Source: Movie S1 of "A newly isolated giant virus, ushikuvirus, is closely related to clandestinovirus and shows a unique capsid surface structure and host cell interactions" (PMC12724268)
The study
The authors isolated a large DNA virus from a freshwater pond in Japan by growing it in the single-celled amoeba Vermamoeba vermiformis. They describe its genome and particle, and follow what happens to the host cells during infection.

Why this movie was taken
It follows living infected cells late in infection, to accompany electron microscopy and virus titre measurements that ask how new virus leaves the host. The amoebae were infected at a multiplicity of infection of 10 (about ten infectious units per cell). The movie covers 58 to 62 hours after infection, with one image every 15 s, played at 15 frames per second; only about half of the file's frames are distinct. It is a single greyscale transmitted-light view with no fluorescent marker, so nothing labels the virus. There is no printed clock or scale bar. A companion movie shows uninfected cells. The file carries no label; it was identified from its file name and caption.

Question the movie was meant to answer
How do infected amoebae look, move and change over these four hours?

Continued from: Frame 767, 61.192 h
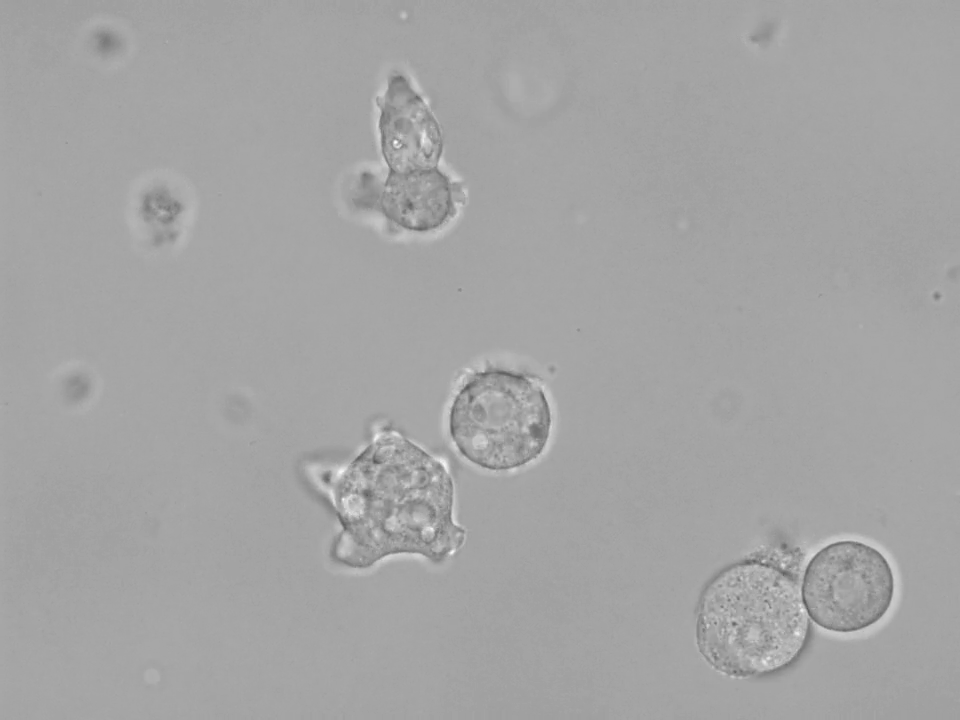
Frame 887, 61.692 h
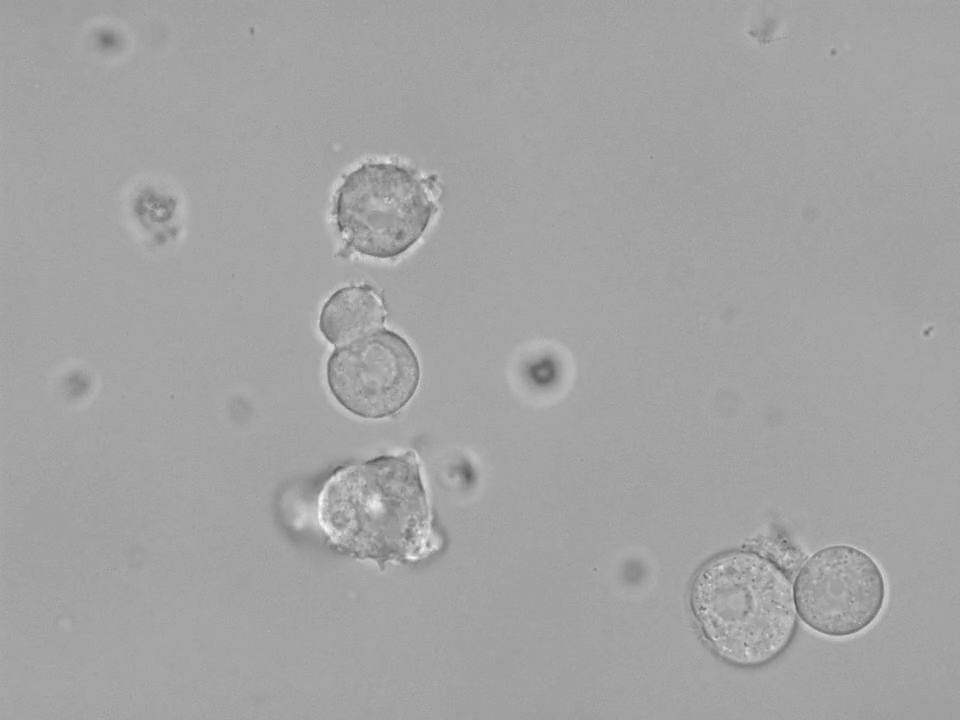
The infected amoebae can still leave a quiet, rounded state and build enough pressure for large blebs. The lower middle cell roughens with fine projections, then smooths within about ten minutes, its vacuoles giving way to fine grain around a plain ringed body. It then raises a blunt, ruffled bulge that grows to more than half the body's width; meanwhile the main body shrinks slightly and keeps the ringed, probable nucleus. Over the same five minutes the cell moves more than a body width and the lobe swings round with it to another side, so the cell is turning as it travels. Weakly attached rolling therefore looks likelier than crawling led by the lobe. A dark body beside it moves the same way but only about half as far, so was probably unattached; its origin is unknown.

The upper cell withdraws its lobe within about three minutes, pushing out shorter ones elsewhere before rounding up, which argues against division. The lower left cell loses its polygonal outline within ten minutes, so any regained grip was brief; it later extends a clear bulge.

Near 61.25 h a ragged strand of fine granules drifts across the upper field. It resembles the frond, yet no cell in view holds it, so such material also floats free; its source and content are unknown. The right-hand pair stays spherical and touching, with the frond between them. No cell lyses in view.

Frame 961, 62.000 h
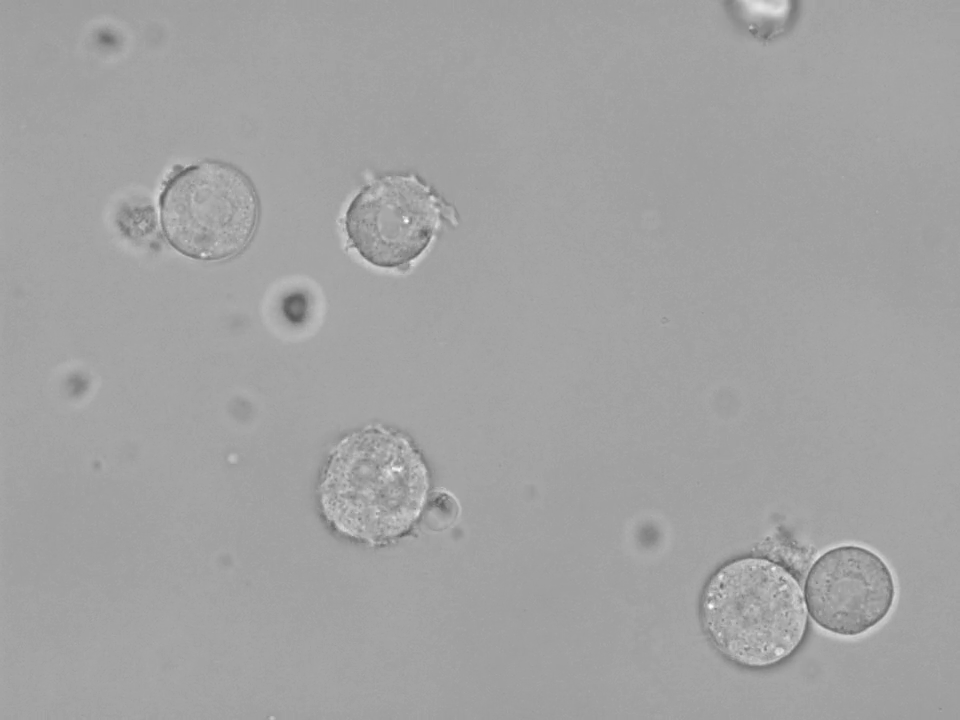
The infected amoebae end the four hours intact: no cell in view bursts, although undetected virion release by exocytosis remains possible.

The lower middle cell draws its giant bleb back, which supports a reversible bulge over division. Fine projections first cover the lobe, probably as a contractile cortex re-forms beneath its membrane. The lobe then narrows to an arm and shrinks to a small remnant, while the main body enlarges slightly. Meanwhile the cell moves about two body widths, mostly within six minutes, stopping beside the small granular body. The lobe faces the direction of travel, but an out-of-focus body drifts roughly the same way, though more slowly, so flow may carry a poorly attached cell.

The lower left cell loses its clear bulge and becomes round with short bristles. The dark body near it resolves as a clear vesicle with dense contents, then touches the cell; budding was not seen. The upper cell keeps changing small blebs, while the right-hand pair stays quiet, with its frond.

The cells end with far fewer vacuoles than at 58 h and an evenly fine-grained interior, most clearly the lower middle cell and the right-hand pair. Uninfected cells stay coarsely vacuolated throughout their own four hours, so the smoothing probably belongs to infection, though what replaces or empties the vacuoles is not visible.

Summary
A healthy *Vermamoeba* crawls when actin assembly and cortical contraction drive cytoplasm into one leading pseudopod. These infected cells still generate that force but rarely organise it around one front. From 58.0 h they are rounded or ovoid, with short projections appearing and vanishing on different sides. The largest bulges were reversible: the upper cell raised a giant bleb at 59.73 h within about 30 seconds and withdrew it within a minute, formed two lobes near 61.19 h that merged within about three minutes, and the lower middle cell raised and withdrew a lobe between about 61.6 and 62.0 h. Pressure probably fills such blebs where the cortex weakens, and a re-formed cortex draws them back. Polarity was brief, as in the lower left cell's short step near 60.2 h. Cells went quiet one by one: the large right-hand cell was nearly round from about 58.3 h, its smaller partner a smooth sphere from about 60.9 h, while others kept blebbing. Vacuoles also gave way to an evenly fine-grained interior, first in the large right-hand cell and by 61.7 h in the lower middle cell. Fully visible cells kept their margins and contents, so none was seen to lyse.

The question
The movie answers this partly, and the uninfected companion movie sharpens it. Blebbing and many-sided projections are not specific to infection: uninfected cells do both. What differs is that infected cells are rounder (median outline eccentricity about 0.55 against 0.70), tend to be displaced less over ten minutes, sometimes become smooth spheres, and lose their vacuoles, whereas uninfected cells stay irregular and coarsely vacuolated. Not every cell fits: an angular, vacuolated amoeba crossed the field at about 60.0-60.2 h. Displacements occur, but poor adhesion and flow may explain many of them. The absence of lysis in a handful of cells over four hours is compatible with non-lytic exit, but does not demonstrate it: virions are unlabelled and too small to identify, and lysis could occur elsewhere or later. In other work, clandestinovirus, which belongs to the same clade as ushikuvirus (PMC13289167), rounds and detaches this host, leaves by exocytosis, and lets cells persist rounded for days without lysis (PMC8383183).

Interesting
1. The right-hand cell keeps a granular frond for most of the movie, seen touching its surface from about 58.5 h. Similar material also occurs free: a small tufted body from 59.3 h and a loose strand near 61.25 h, and free bodies look more numerous by 62.0 h. The cells may shed vesicles or membrane, perhaps with virions. Attachment is fairly certain; origin and content are unknown, and debris may simply settle or drift in. Correlative electron microscopy and capsid labelling, with uninfected controls, would test this.

2. Giant blebs come and go in about one to a few minutes, or over some twenty in the lower middle cell, with no visible loss of the cell body, suggesting that membrane-cortex repair survives late infection. Reversibility is well supported; the mechanism is inferred. Live actin and membrane markers, with myosin inhibition and osmotic changes, would test it.

3. Cells lose their vacuoles while keeping a ringed body with a rounder core (right-hand cell at 58.0 h; three cells at 60.69 h), and the right-hand cell does not swell. The ring may be a persisting nucleus, which is informative because clandestinovirus replicates in the nucleus (PMC8383183) and its relative furtivovirus packages virions in the nucleoplasm as the nuclear membrane breaks down (PMC13289167). Confidence is moderate; a viral factory remains possible. DNA staining, nuclear-envelope and vacuole markers, and viral DNA hybridisation would distinguish them.

